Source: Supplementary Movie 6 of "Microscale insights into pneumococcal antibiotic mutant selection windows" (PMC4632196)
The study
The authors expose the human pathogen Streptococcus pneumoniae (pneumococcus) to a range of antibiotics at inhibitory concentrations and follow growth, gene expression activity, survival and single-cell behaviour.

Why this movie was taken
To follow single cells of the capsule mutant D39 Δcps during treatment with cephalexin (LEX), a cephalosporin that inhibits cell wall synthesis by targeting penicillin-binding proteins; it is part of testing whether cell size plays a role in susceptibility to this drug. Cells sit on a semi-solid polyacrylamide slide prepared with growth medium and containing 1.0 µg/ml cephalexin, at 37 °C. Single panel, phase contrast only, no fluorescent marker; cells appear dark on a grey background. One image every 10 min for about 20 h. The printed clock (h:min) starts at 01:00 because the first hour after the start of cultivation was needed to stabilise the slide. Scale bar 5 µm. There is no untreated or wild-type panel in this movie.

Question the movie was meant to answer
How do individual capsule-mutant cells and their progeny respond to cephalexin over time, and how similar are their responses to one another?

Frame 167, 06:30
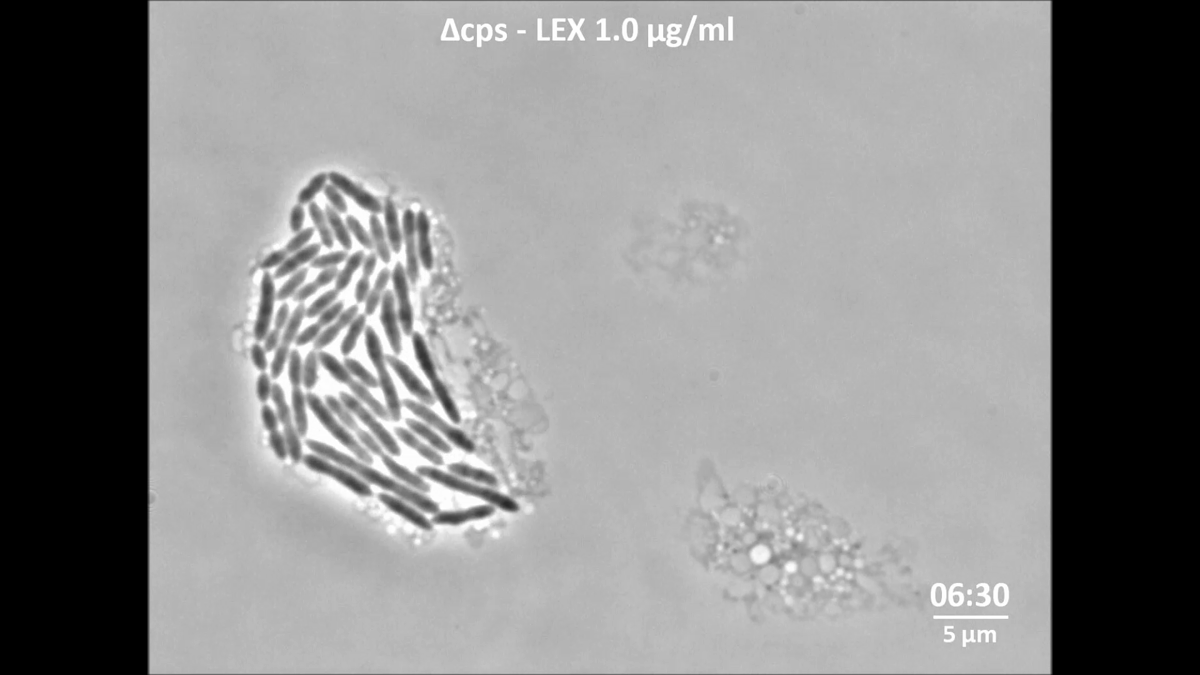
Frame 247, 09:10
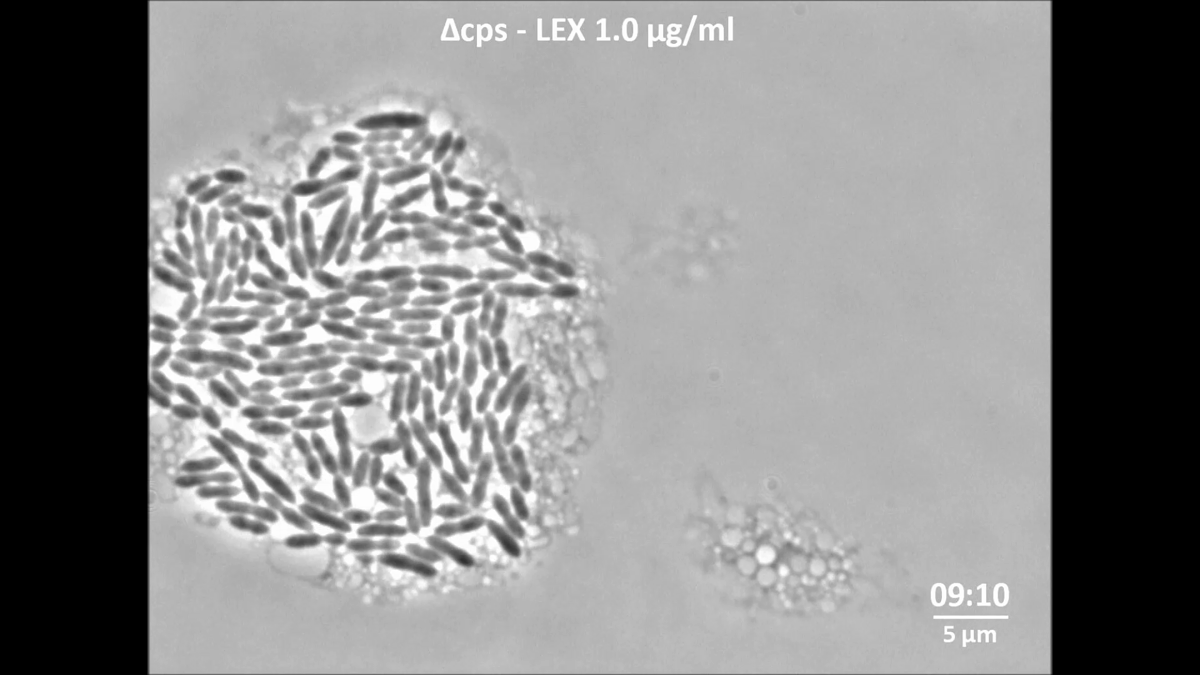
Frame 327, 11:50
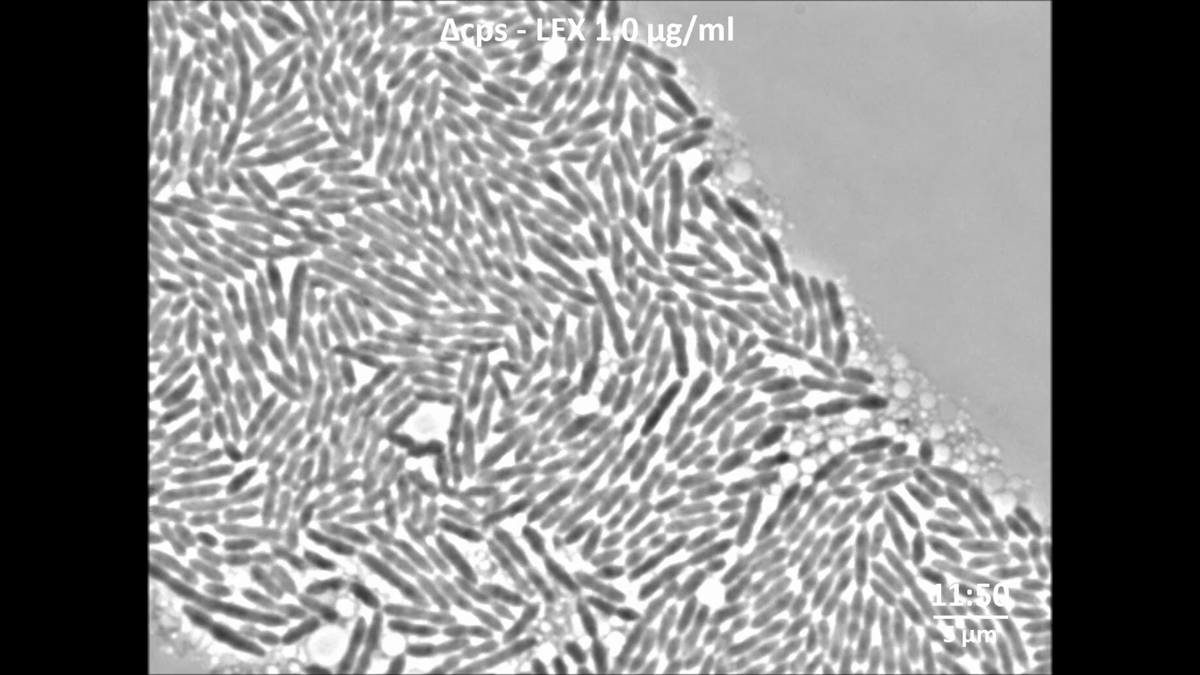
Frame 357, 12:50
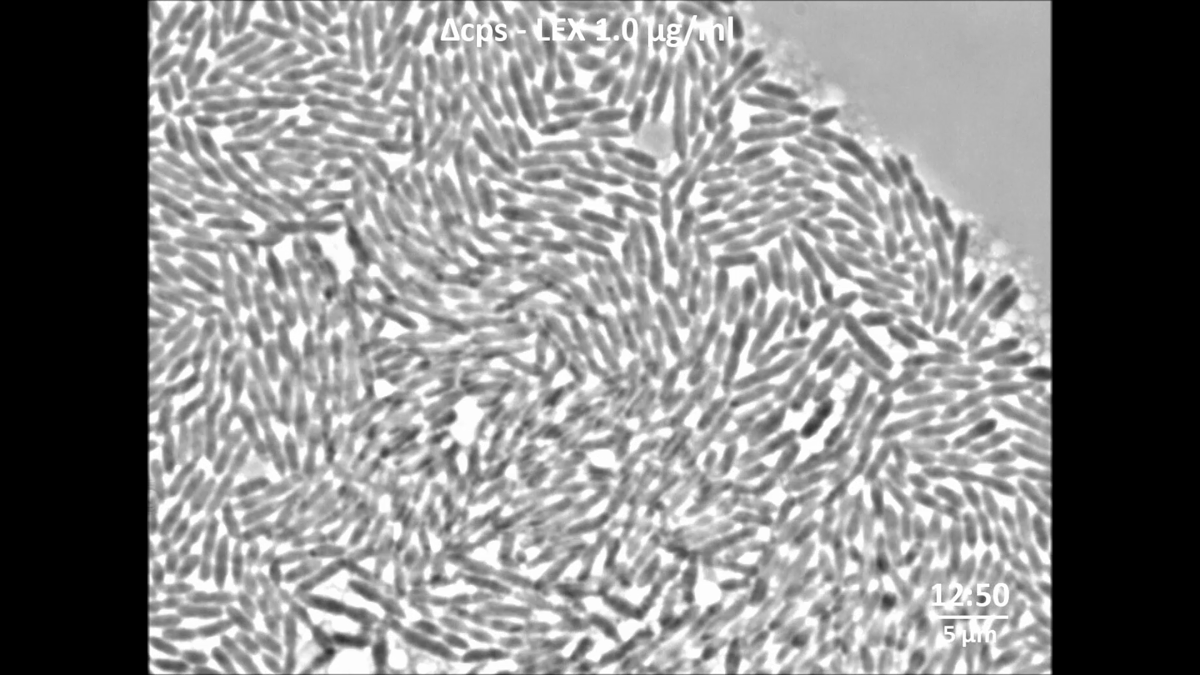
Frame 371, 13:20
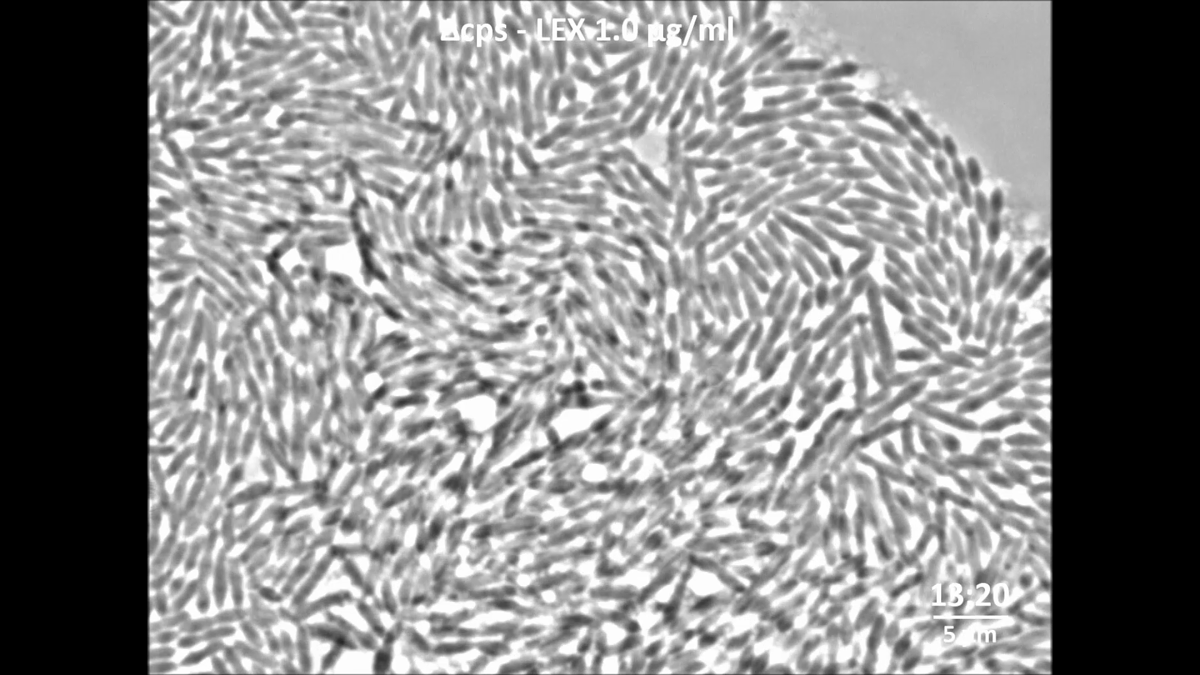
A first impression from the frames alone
Long rods lie at the margins while interior cells are already short. Seen: at 07:40 rods of about 5–7 µm border the debris while interior cells are mostly 2–3 µm. At 10:40–11:10 the lower edge and lower interior again hold longer, looser rods than the upper interior, and margin rods of 4–6 µm persist at 11:50. Inference: if dense cells and debris bind or degrade cephalexin, the colony could create its own drug gradient, so septation recovers inside while edge cells stay exposed. This would be collective protection at a scale of tens of micrometres. Faster growth at the edge could also lengthen cells.

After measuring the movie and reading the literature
Long edge rods are brief, not a gradient
In one capsule-less pneumococcus colony growing in cephalexin, unusually long rods lined part of the edge at two moments, but an hour after the first the edge rods were shorter than the inner ones, so a lasting centre-to-edge length gradient was not found; why the long rods appear was not tested.

What cannot be settled comes first. The movie has no untreated capsule mutant, the drug was not measured, and I did not track lineages. The cause of the long rods is therefore untested. Everything below concerns one colony.

The long rods are real at one moment. At 07:50, 6 of 13 hand-measured rods facing debris or the top margin were at least 5 µm long, against 3 of 62 inside and 0 of 10 on the debris-free margin. Several carry constrictions, so some may be short chains. The measurement was not blind, and the automated segmentation, which cuts some of these rods, did not reproduce it in that frame.

The rule 'long at the edge, short inside' does not last. One hour later, by the same hand method, 0 of 26 debris-facing rods reached 5 µm and the edge was shorter than the inside, 2.35 against 3.08 µm. Across 20 time points automated length hardly changed with depth. At 10:40 the lower edge was long (2.75 µm, n 22) while the upper and right rim, also lined with debris, was not (1.84 µm, n 50). By 11:10-11:50 edge and interior were alike.

Nor is an edge difference a mark of cephalexin. Drug-free HRP colonies had longer outer cells; wild type in cephalexin had shorter ones; drug-free wild type showed little. Outer cells were wider in drug-free colonies too.

A colony-made drug gradient is thus not supported, but not excluded. One late measurement leans its way: dark cell area fell from 0.330 to 0.247 in the outermost 3 µm between 17:00 and 21:00 and barely changed further in. That strip is small and mixed with debris. It also corrects my by-eye impression that late lysis was mainly inside.

I first preferred patches of related, affected cells. A spatial test weakens this: neighbours were no more alike than chance at 06:30-08:30 (0 of 4 frames), and the later weak similarity was matched in drug-free colonies. What remains is plain heterogeneity: some cells elongate, some vanish into debris, and others shorten, as a check shows by eye.

The source paper reports this variability and prints stills of this movie in Supplementary Figure 10c, without length by position. Depth-dependent drug response (PMC9093743) and drug uptake by dying cells (PMC6298785) are known in other systems. The remainder is a small, single-colony measurement of low interest.

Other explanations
1) Colony-made cephalexin gradient, interior recovering first: about 12%. For: long debris-facing rods at 07:50 and lower edge at 10:40; between 17:00 and 21:00 dark cell area fell in the outermost 3 µm of the visible upper-right edge (0.330 to 0.247) and changed by 0.017 or less further in, the direction this idea predicts, though that strip is small and includes debris and background. Against: edge shorter than inside at 08:50 (hand), flat length-depth relation, short upper debris-bordered rim at 10:40, wild type in cephalexin reversed; a small molecule should equilibrate over 20 µm quickly (inference). Drug was never measured. 2) General microcolony edge effect (crowding, growth, cells lying flat): about 20%. For: drug-free HRP longer and wider at edge, drug-free wild type wider at edge. Against: does not explain one-sided long rods or the 08:50 reversal. 3) Optical: outermost cells look darker and wider in treated and untreated colonies; adds to the impression, cannot make 5-7 µm rods; about 5%. 4) Failed separation (chains) rather than elongation: about 8% as main cause; constrictions visible in several long rods.

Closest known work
Nearest opened: PMC4632196 (source): same movie, heterogeneous response, enlargement and lysis; it does not analyse position. PMC9093743 (opened, passages): E. coli in tetracycline, nutrient gradients give small slow interior cells and a depth-dependent drug response; different drug, species and device, no debris. PMC6298785 (opened, passages): dying E. coli absorb LL37 and spare others, shown with labelled peptide; a similar protection idea, not a beta-lactam. Abstract only: PMC10333910 (lysis probability rises with filament length under beta-lactams, no spatial part); PMC5189934 (collective chloramphenicol resistance with pneumococcus, needs a resistance enzyme). Left as new: only the measurement that edge length in this colony reverses within an hour.

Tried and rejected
Patch or lineage-patch reading, my first choice: withdrawn as a claim after Moran's I found no near-neighbour similarity at 06:30-08:30 and no excess over drug-free colonies later. Late lysis mainly inside, judged by eye from a check: not supported by the area measurement in a check, withdrawn. Three segmentation versions dropped; the one used splits some long margin rods, hence hand measurement at 07:50 and 08:50. A check gave overlays but no numbers; rerun on ten frames in a check. The debris detector catches the halo, so its 'clean edge' groups are tiny and not relied on. Compartment length gave no consistent depth trend. Not run: lineage tracking, per-cell lysis rate, blind measurement; not possible: untreated Δcps, drug or PBP measurement. Literature searches found no direct report of an edge-to-centre length gradient under a beta-lactam, in ten searches or fewer of openly licensed papers.

